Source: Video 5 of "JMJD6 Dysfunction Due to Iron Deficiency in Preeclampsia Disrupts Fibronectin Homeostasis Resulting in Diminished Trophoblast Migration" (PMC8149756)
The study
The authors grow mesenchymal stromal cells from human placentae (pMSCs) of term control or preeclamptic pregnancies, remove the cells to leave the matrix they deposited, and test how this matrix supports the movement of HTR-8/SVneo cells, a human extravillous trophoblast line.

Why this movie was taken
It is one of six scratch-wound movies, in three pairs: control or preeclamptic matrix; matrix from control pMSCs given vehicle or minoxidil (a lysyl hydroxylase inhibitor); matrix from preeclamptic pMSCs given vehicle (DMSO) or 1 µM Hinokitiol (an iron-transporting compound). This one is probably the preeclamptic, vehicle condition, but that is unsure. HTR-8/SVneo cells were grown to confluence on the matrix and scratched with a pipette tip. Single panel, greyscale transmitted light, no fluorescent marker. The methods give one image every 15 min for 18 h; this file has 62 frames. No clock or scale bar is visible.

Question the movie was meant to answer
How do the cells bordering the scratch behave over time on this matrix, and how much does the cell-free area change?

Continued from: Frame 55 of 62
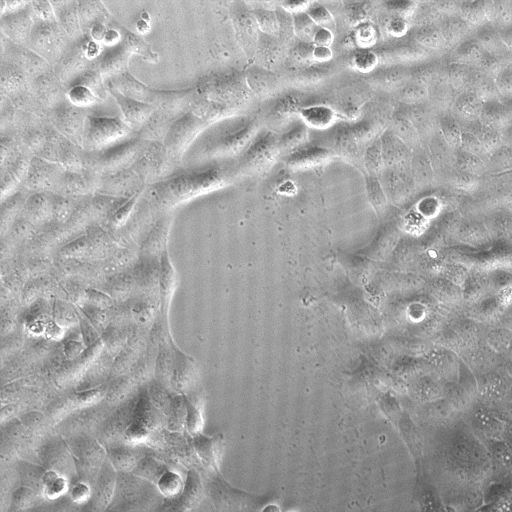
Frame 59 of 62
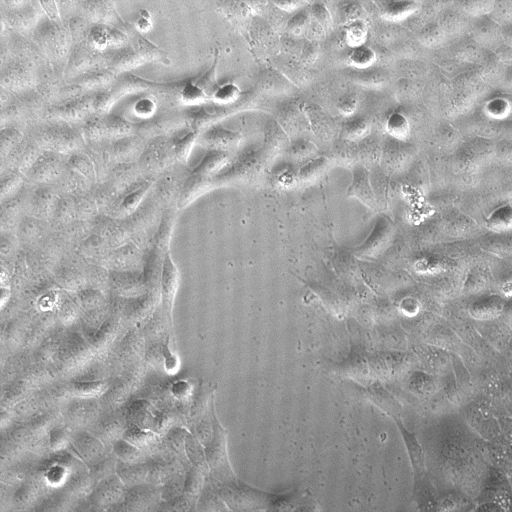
The trophoblast bridge is holding through several near-simultaneous divisions, though it loosens inside. One cell at its left end rounds, splits within 15 minutes and flattens by the hour's end; another on the upper margin rounds more slowly and separates only in the last image, with thin threads probably still gripping matrix. The large contracted cell breaks up into smaller bodies, probably daughters. Small, smooth-rimmed patches, probably openings, appear beside these rounded cells, and most shrink by the last image. The lower rim has now reached the central remnant, which shifts slightly into the bridge against fixed debris, as if cells are pulling on it. That shows it was only loosely held.

The second arc-side sphere breaks into blebs 15 to 30 minutes in, so both cells of that pair are lost. Probable apoptosis now looks more likely, though its cause is unknown. Healthy neighbours spread into the concave arc from its upper shoulder, and farther down the opposite sheet pushes out flat, pointed margins.

On the left, an edge cell draws back to a teardrop, rounds and splits into two small bodies, leaving that border locally withdrawn. The lower wound remains open.

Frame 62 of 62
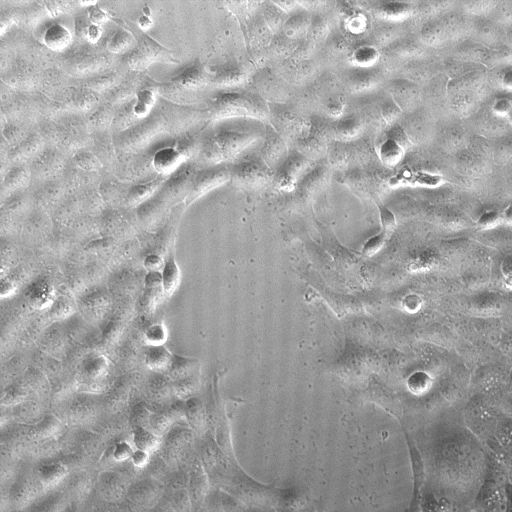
The trophoblasts finally enclose what remains of the concave arc, its upper bay, by spreading across the mouth rather than drawing the deepest part forward. Within 15 minutes thin processes extend down from the upper shoulder, and by the last image a ragged lamella separates the arc from the wound as an oval pocket. The cell at its deepest part rounds, then leaves two bodies along the rim, probably daughters. The blebbed arc-side remains stay compact and shift, probably as neighbours crowd them.

On the bridge, the thread-linked daughters flatten within 30 minutes, restoring its upper margin. The left edge daughters also respread, and a pointed lamella now reaches past their former position, so that withdrawal was temporary. Above them, border cells round and form compact bodies, some probably dividing.

After about 15 hours the upper wound is bridged, but the lower gap still covers about a sixth of the field and a small upper gap remains. Closure is partial, combining spreading with continued division; the matrix's contribution cannot be judged without the paired movie.

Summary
Two sheets of HTR-8/SVneo trophoblasts partly close a scratch by coordinated spreading while continuing to divide. Within the first hour, border cells extend thin margins onto the cleared surface. Over the next nine hours the advance is patchy: some protrusions withdraw, while from about 7.5 h the upper sheets converge and elongated cell bodies follow their lamellae. The sheets meet across the upper wound at about 10.5 h, and by 11.5 h the contact is a broad bridge. Smooth, curved rims suggest tension, though actin is not labelled.

Throughout, cells round, split and usually respread within 15 to 60 minutes. Division adds cells, but rounding briefly costs matrix contact, and border margins often recover once daughters flatten. The bridge survives repeated divisions. The concave arc closes in two steps, its lower bay by about 13 h and the mouth of its upper bay by 15.25 h, but the lower wound remains open. The large oval in the lower opposite sheet stays outlined to the end; whether a thin cell covers it is unclear.

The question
The movie partly answers it. Border cells mostly advance as connected sheets, unevenly and with reversals, rather than escaping singly. The traced cell-free area, leaving out that oval, falls from 64% of the field (frame 1) to 49% (frame 15), 43% (frame 28), 36% (frame 43) and 20% (frame 62), a loss of about two-thirds, fastest in the first 3.5 h. Each value is uncertain by a few percent, because thin margins have little contrast. Frames 40–47 show bridging; frame 62 shows incomplete closure. The file ends at about 15 h, not 18 h. Video 6, in the same format and perhaps its pair, closes fully but starts from a narrower scratch; by one automatic measure both lose similar area in the first 7 h (about 21 and 24% of the field). Final openness therefore partly reflects starting width, and without confirmed identity and replicates neither movie shows whether this matrix slows closure.

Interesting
1. Cells that stay round. One slowly dividing cell beside the arc left a pair that stayed round for over seven hours, then blebbed (frames 23–59). A left-sheet sphere that was not seen to divide blebbed after about 6.5 h (frames 7–33), while one in the lower opposite sheet stays round for 11 h to the end (frames 18–62). So prolonged rounding is not unique to one pair and does not always end in death. Blebbed clumps also line the wound in Video 6, so they are not special to this matrix. I am fairly sure of the sequence, less of apoptosis, and unsure of cause: mitotic error, failed adhesion or cells lying on the sheet. Test with H2B imaging, a caspase reporter and integrin staining.

2. A bridge that tolerates mitosis. Several bridge cells rounded without parting the sheets (frames 47–62), although small openings probably appeared between them (frames 56–58). In other cells, mitosis weakens adhesion to matrix but strengthens it to neighbours [PMC10104879]; that may apply here. The observation is firm; the mechanism is a guess. Test with live cadherin and actin markers, and compare closure with division blocked.

3. An arc that lagged. A tongue divided it from about 9.5 h; the lower bay filled as a rim cell divided and respread, while the upper bay was enclosed by spanning its mouth. Scratch-damaged matrix, poor local adhesion or tension could explain the lag; confidence is moderate. Gaps over non-adherent substrate can be closed by contraction of the edge cells [PMC4309897], so missing matrix need not prevent it. Test by staining fibronectin and collagen there, cutting the rim with a laser, and comparing removable-barrier wounds that spare the matrix.

